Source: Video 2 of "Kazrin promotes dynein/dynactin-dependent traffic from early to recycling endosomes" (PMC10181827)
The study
Kazrin is a widely expressed vertebrate protein. The authors made kazrin knock-out mouse embryonic fibroblasts (kazKO MEFs) with CRISPR-Cas9 to examine its role in endocytic traffic and in cell behaviours that rely on that traffic.

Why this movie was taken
To compare dividing cells. Four panels, left to right: wild-type (WT), kazKO, kazKO expressing low levels of GFP (control), and kazKO expressing low levels of GFP-kazrin C (labelled GFP-kazrin). Cells are in Matrigel. The caption says epifluorescence microscope, but the methods describe phase contrast with a 10x objective; the images are greyscale transmitted light and no fluorescent marker is shown. Clips run from when the mother cell attached to the substrate until the daughters were completely separated; a panel that turns plain black or white has ended. Images were taken every 10 min; the printed clock runs 00:00 to 00:21 without units and may simply count frames. Scale bars 10 µm; magnification differs between panels.

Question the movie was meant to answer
How does division proceed in each of the four cell types, and how long do the daughter cells take to separate completely?

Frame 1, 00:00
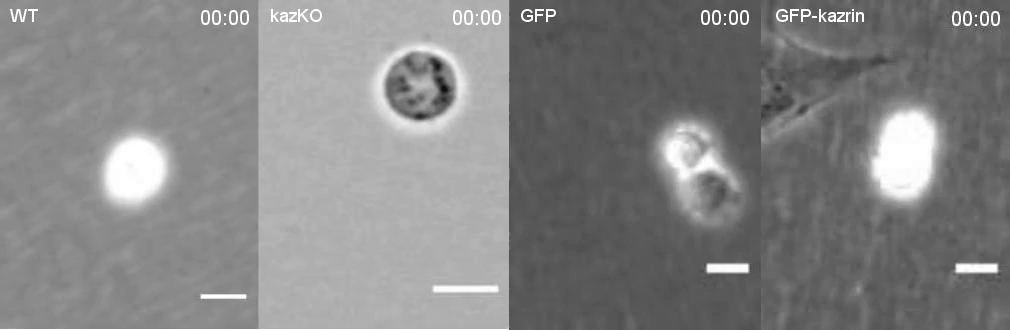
Fibroblasts normally divide by rounding up as cortical actomyosin tension and internal pressure rise, then segregating chromosomes and pinching at the equator with an actomyosin ring. The daughters stay joined by a thin bridge with a midbody of packed microtubules. In many animal cells ESCRT-III cuts that bridge; in fibroblasts traction between respreading daughters may also rupture it (PMC5823655, PMC9730121), whereas in HeLa cells high bridge tension delays the cut (PMC9730121). Endosomal traffic matters in other cells: loss of the early-endosome GTPase Rab5 impairs ESCRT-III placement at the bridge and delays abscission (PMC6679584). The experiment asks whether losing kazrin, a protein studied here for its role in endocytic traffic, slows final separation, and whether kazrin C restores it where GFP alone does not.

All four cells are compact and unspread, but probably not at the same stage. The WT cell is a single, nearly round body about 14 µm across, with no furrow. The kazKO cell is also a furrowless sphere; its darker, granular look probably reflects focus or optics rather than genotype. The GFP control cell already has two lobes meeting at a narrow waist, consistent with an ingressed furrow. The GFP-kazrin cell is oval, perhaps elongating toward anaphase, beside a spread neighbour. Chromosomes are not resolved, so mitotic phase is inferred from shape alone.

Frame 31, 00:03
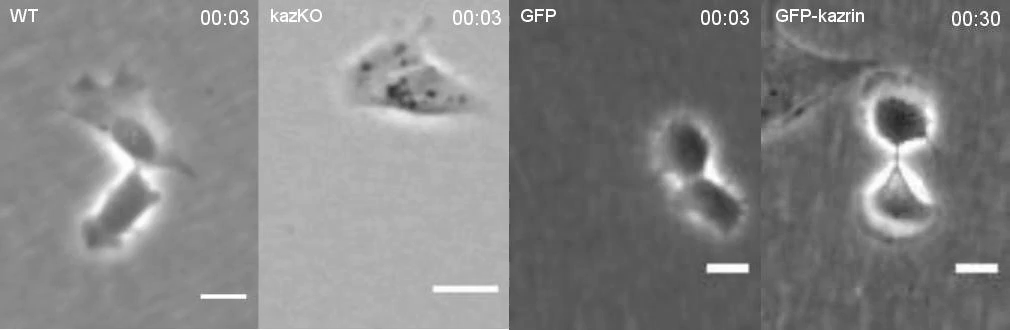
All three cells that began unfurrowed have now cleaved, so furrow ingression does not need kazrin: the kazKO cell was already two bodies at the first count, while WT elongated first and furrowed by the second. The GFP-kazrin panel reads 00:30 where the others read 00:03, which fits the 10 min sampling and suggests that each count is 10 min, so cleavage took about 10–20 min. This is as expected for actomyosin ring constriction.

The cells now enter the slower stage, re-adhesion and bridge maturation. GFP-kazrin daughters have drawn apart, with cytoplasm tapering into a thin bridge, probably the midbody-containing one, under tension. WT daughters are flattening and extending protrusions away from each other but still meet at a narrow junction. The kazKO daughters have spread side by side, with no bridge resolved, so contact alone cannot show whether they remain connected. The GFP control pair has only flattened modestly and stays closely apposed. No completed separation is evident yet.

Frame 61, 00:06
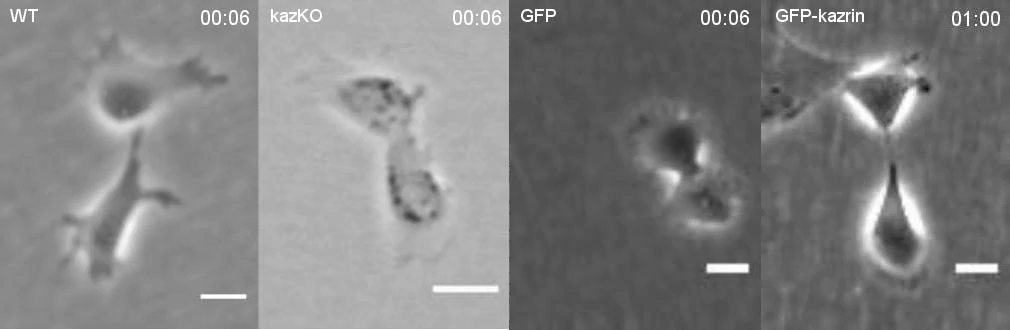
The daughters are now using traction to pull their connection apart, and the GFP-kazrin pair gets furthest. Their bridge stretched as both cells tapered along one axis, and between 50 and 60 min its visible continuity was lost, leaving a stalk on one sister and a short, faint stub on the other, about 8 µm apart. This probably marks abscission, though a strand too thin for the 10x objective could remain, and whether ESCRT-III or tension made the break cannot be seen.

The WT daughters are polarizing: one extends a ruffled protrusion sideways, while the other draws out a long process still ending at its sister, so separation looks close but unproven.

The kazKO daughters moved from side by side to end to end, so they can migrate, but a broad, pale region still joins or overlaps them. The GFP control pair flattens in place, with little separating movement. One cell per condition cannot establish that kazrin causes these differences.

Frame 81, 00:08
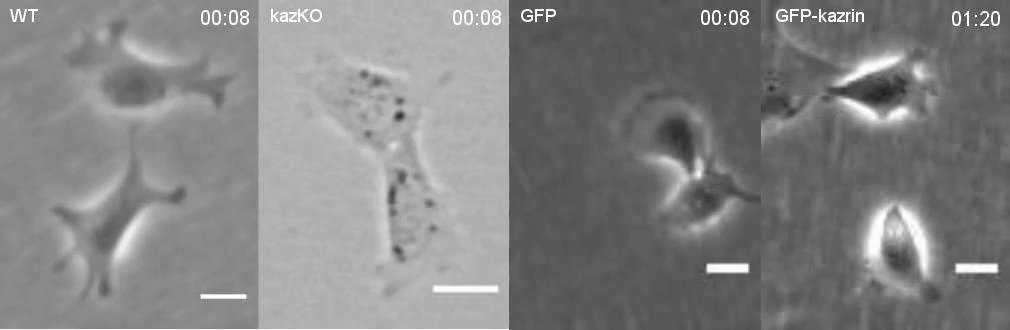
The GFP-kazrin daughters now lose whatever kept their facing tips drawn out. At 70 min no strand is resolved in the gap, which has widened to about 13 µm, yet each cell still points toward the other. By 80 min the long stalk has collapsed into its cell, the sister's tip has blunted, and roughly 20 µm separates them. Either a filament too thin to resolve gave way between 70 and 80 min, or the bridge was already cut by 60 min and the stalk was withdrawn later; the images cannot choose between cutting, tearing and slow retraction.

The WT daughters are nearing that point: their protrusions pull in several directions while the connection thins to a faint thread, not visibly broken and faintest near the lower sister's taper.

The kazKO daughters spread thinly and extend lamellae at their outer ends. Their broad junction has narrowed, first to a wedge at 70 min and then, at 80 min, to a slender link along one side with an open gap beside it, so this pair too is drawing out a connection. The GFP control daughters also become motile, one with a fan-shaped lamella and the other with a lateral process, but a narrow junction persists. Neither pair lacks protrusive activity.

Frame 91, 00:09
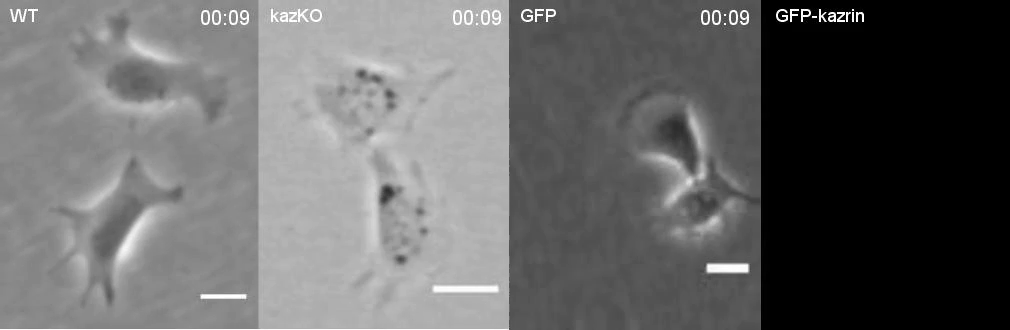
The WT link has visibly broken during this 10 min. The thread that spanned the gap at 80 min is lost over about 4 µm beside the lower sister, whose taper now ends in a short, pointed tip, while an isolated remnant about 3 µm long stays next to the upper sister. The thick base of the taper has hardly moved, so the thread gave way at its faintest stretch without obvious recoil; the remnant could hold the midbody, but nothing here marks it. A thinner filament could remain, so the membrane cut itself is not seen.

The GFP-kazrin clip has ended, so the authors scored complete separation by 80 min; that is an upper limit on when its bridge was cut.

The kazKO daughters have lost the slender link they had at 80 min. Faint stubs lie in line where it ran, about 4–5 µm apart, one by each cell. On the other side the lower cell has put out a tapered process toward its compacted sister, but a narrow gap of roughly 1–2 µm still separates the two. This may be the true bridge giving way, or one of two links, and a thread below resolution could remain. The GFP control pair remains joined at its narrow junction, despite the upper daughter's persistent lamella facing away, so its protrusive activity has not yet separated the sisters.

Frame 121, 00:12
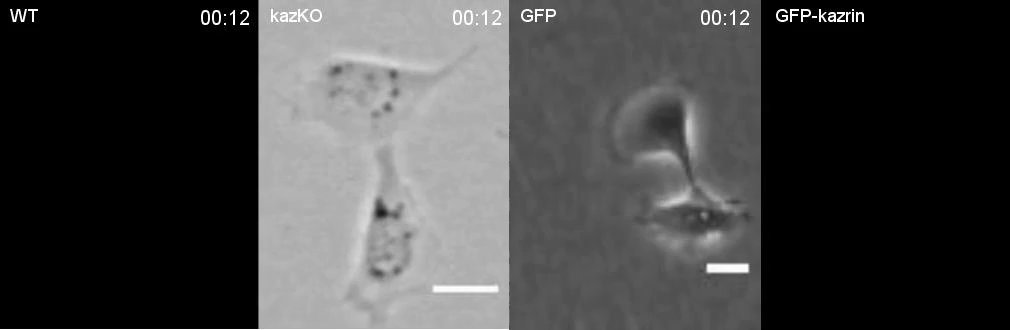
The WT daughters have now separated. The remnant beside the upper sister is gone by 100 min, and the lower sister's pointed tip then broadens into a thin, flat edge by 110 min, as if a cell no longer held by a bridge were reorganizing that margin for spreading. Their clip then ends. The link broke visibly between 80 and 90 min, so the later minutes show clearance of the remnant and reshaping, although the cut itself was not resolved.

The GFP control sisters are still joined, but the link is now probably under tension. As the fan-shaped daughter's lamella pulls away, its rear draws into a thin tail roughly 10 µm long, meeting a small peak on its sister, which has elongated across that axis. So this kazrin-deficient pair can generate traction; the unfinished step may be bridge severing.

The kazKO sisters have come back into contact. By 100 min the lower cell's new process reaches the upper sister's margin, and at 110–120 min it ends bluntly, about 2 µm wide, against that cell's spreading lamella. After the gap at 90 min, this looks more like one sister's process touching the other than an untouched bridge, though a hidden thread could have persisted. One pair per condition cannot show that kazrin sets these times.

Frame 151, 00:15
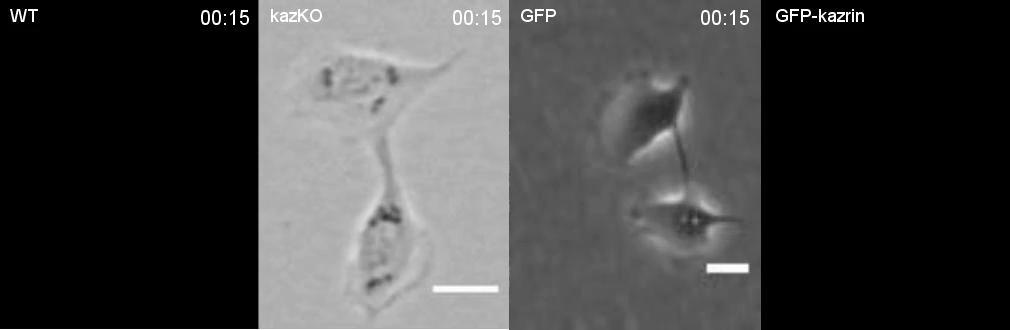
The GFP control sisters remain linked at 150 min and draw their connection into a thin strand, as the WT and GFP-kazrin sisters did earlier. The fan-shaped daughter pulls its cell body away, lengthening the link from about 10 to 15 µm while its trailing edge straightens. The strand stays straight, as expected under tension, and has no obvious break. Its sister's small peak has flattened and the strand fades at that end, so the bridge may be weakening there, though the phase halo could hide it.

The kazKO sisters stay in contact through a process about 10 µm long that has narrowed from about 2 µm to nearer 1 µm and still meets the upper sister's lamella. Thinning under pull would be expected of a bridge, but equally of an adhering process that one cell drags out, and the gap at 90 min makes the second reading at least as likely. Dark granules remain clustered at the neck-facing side of the lower cell's nucleus, but cannot be identified as endosomes. Traction is therefore probably present in both pairs; slow severing is plausible for the GFP control, and unresolved for kazKO.

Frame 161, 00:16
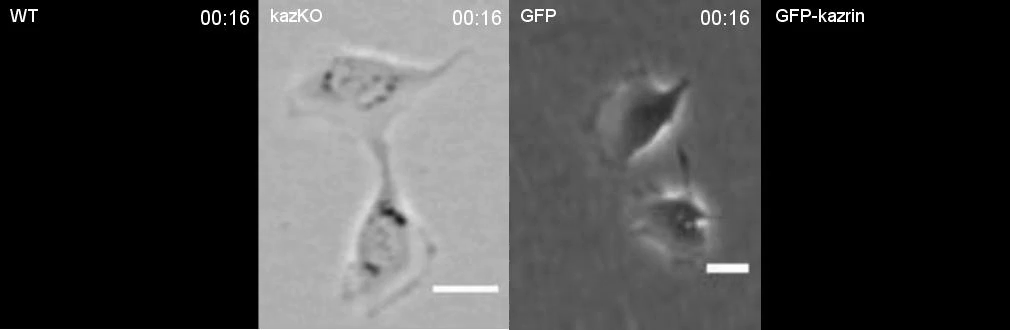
The GFP control bridge has probably given way after about 150–160 min, next to the fan-shaped daughter. That cell's rear edge is now smooth where the strand had been anchored, and a gap of roughly 5 µm separates it from the remaining 10 µm strand, still leading toward the sister. The free end has thickened into a spindle, as expected if a tensed bridge recoiled and its membrane and cytoplasm bunched up; it may contain the midbody, but nothing here marks it. I had suggested weakening at the sister's end, but the loss is at the opposite end. A filament too thin to resolve could still span the gap, and ESCRT-III cutting cannot be told from tearing. The sister has also largely withdrawn its lateral process.

The kazKO daughters still meet through a slender neck, which may be a bridge or an adhering process. The lower cell spreads thin protrusions away from its sister, so traction probably continues without visible release, now at twice the time at which the GFP-kazrin clip ended.

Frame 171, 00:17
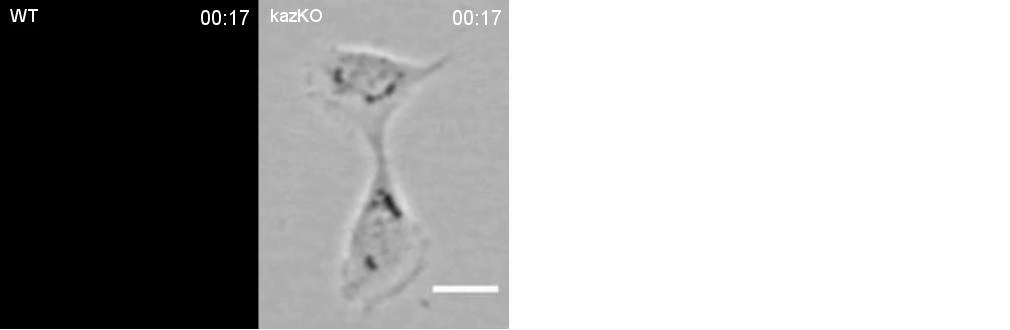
The kazKO daughters still meet at about 170 min, and both cell bodies now funnel into a shared neck. The slight kink in the neck has straightened, and its narrowest part, roughly 1 µm wide or less, lies between two opposing tapers. Pull from both ends would give that shape, so the junction probably bears load. It would suit a continuous bridge, but after the gap at 90 min a firm adhesion between one cell's process and its sister would do as well, and cytoplasmic continuity is unproven. The upper cell has drawn in its outer lamella and side process by about 3 µm each, and the lower cell has pulled in part of its lateral edge, so the pair gains little distance. Some of the lower cell's dark granules sit further into its taper, perhaps simply carried along as the cell elongates.

The GFP control clip has ended, so the authors scored separation at about 160 min, supporting the break inferred there. Both kazrin-lacking pairs therefore stay in contact longer than WT and GFP-kazrin, still with one pair each.

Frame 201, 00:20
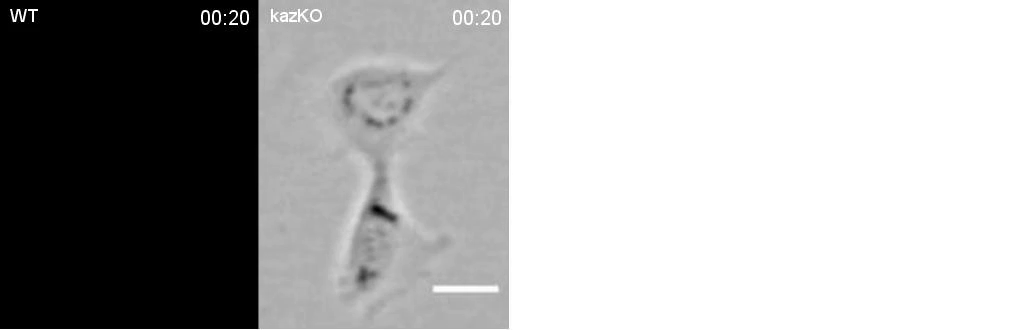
The kazKO daughters remain in contact at about 200 min, but they are now shortening the connection rather than stretching it. The upper sister shifted toward the other, bringing their nuclei roughly 3 µm closer, and the neck became shorter and thicker, so traction along it has probably dropped.

At 180–190 min the upper sister spread a ruffling lamella at the base of the neck, and the lower cell's process ended there as a blunt rod. By 200 min that lamella had drawn in and the upper cell tapered into the neck again. Such a changeable junction is easier to explain by a process adhering to its sister than by a fixed bridge, although a bridge hidden beneath the lamella is not excluded. The process has not recoiled, however, as the GFP-kazrin stalk did.

The lower cell meanwhile turned its broad lateral lamella into a narrow sideways process, pulling across rather than along the neck. Protrusion therefore continues without producing separation.

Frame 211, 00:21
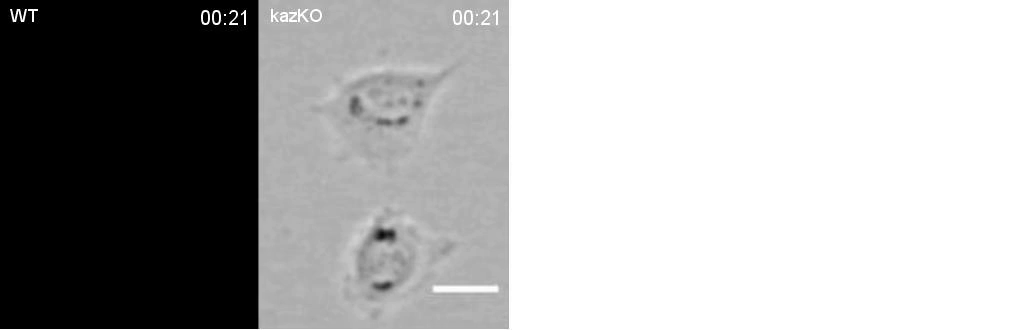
The kazKO daughters finally come apart, about 210 min into the clip. Between 200 and 210 min their thick neck vanished, leaving a clear gap of roughly 7 µm. The lower sister pulled its long process back to a short tip, and its cell body and nucleus rounded up and moved about 3 µm away. The upper sister replaced its taper with a thin, flat margin, as the WT cell did. The recoil suggests that the junction still bore some load, even if less than at 170 min. Loss of a bridge and release of a firmly adhering process would look alike; in HeLa cells a drop in bridge tension promotes abscission (PMC9730121), so the slackening before release does not exclude a bridge.

By the ends of the clips, separation was complete at 80 min with GFP-kazrin, 110 in WT, 160 in the GFP control and 210 in kazKO, although the WT link had visibly broken by 90 min and the kazKO pair showed a gap then before touching again. Since furrowing was prompt where its start was seen, and both kazrin-lacking pairs extended and pulled, the delay lies after cleavage. Slow endosomal delivery to the bridge could explain it, but so could less effective migration that leaves sisters touching, and each condition is one pair.

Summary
A fibroblast rounds up, cleaves with an actomyosin ring, then respreads while a thin bridge joins its daughters. Separation needs that bridge severed, by ESCRT-III in many cells; in fibroblasts traction may also rupture it (PMC5823655), while in HeLa cells tension delays the cut (PMC9730121). Endosomal traffic contributes in other cells (PMC6679584). Neither ESCRT-III nor endosomes are visible here.

Taking each clock count as 10 min, WT, kazKO and GFP-kazrin cells cleaved within 10–20 min; the GFP control was already constricted at the start. The pairs then diverged. GFP-kazrin daughters pulled apart quickly; their link was no longer resolved at 60 min and their stalk collapsed by 80 min. WT daughters crawled apart, their thread broke between 80 and 90 min, and its remnant was gone by 100 min. GFP control daughters spread a lamella but kept a narrow junction, which became a taut strand by 120 min and probably broke by 160 min. The kazKO daughters drew out a slender link by 80 min and lost it by 90 min, but a new process brought them back into contact by 100 min; that neck narrowed by 170 min, shortened and thickened by 200 min, and disappeared by 210 min, when the lower sister recoiled.

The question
The movie answers partly. All four cells divide in two, and the three that started unfurrowed cleave promptly, so kazrin is not needed for furrowing. By the ends of the clips, separation took about 80 min with GFP-kazrin (clock 00:08, that panel's 01:20), 110 in WT (00:11), 160 in the GFP control (00:16) and 210 in kazKO (00:21). The order fits late separation without kazrin that kazrin C rescues and GFP does not. The kazKO time is the least certain as a measure of abscission: a gap at 90 min allows an earlier cut followed by renewed contact. The GFP control started past furrowing, so its time is a minimum by comparison. One pair per condition, 10 min sampling and unresolved bridges leave the size, generality and mechanism of the delay open.

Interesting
1. Kazrin-lacking sisters moved apart less. At 80 min, cell centres were roughly 40 µm apart with GFP-kazrin and 32 in WT, but only about 17–20 in kazKO and the GFP control. The companion migration movie, one undivided cell each, points the same way: over nearly 7 h the tracks spanned about 145 µm in WT and 155 with GFP-kazrin, against 100 in kazKO and 90 with GFP. Weak migration could leave a bridge unruptured or the sisters touching, or an uncut bridge could hold cells back. Confidence is low to moderate. Laser-cutting bridges, then tracking speed, would separate these.

2. Dark granules clustered on the neck-facing side of the lower kazKO nucleus from 90 min onward, with a second clump at the opposite end both before and after separation. Stalled endosomes are one guess; lysosomes or lipid droplets are as likely, and optics differ between panels. Confidence is low. Live markers for recycling endosomes, lysosomes and lipid would identify them.

3. Links seemed to release unevenly: the GFP control strand broke beside the fan-shaped daughter, the WT thread broke beside the lower sister and left a remnant by the upper one, and one GFP-kazrin sister kept the longer stalk. One-sided cutting could decide who inherits the midbody remnant. Confidence is moderate for the asymmetry, low for its cause. Imaging tubulin, a midbody marker and ESCRT-III each minute would test it, and would show whether the kazKO bridge was cut at 90 or 210 min.

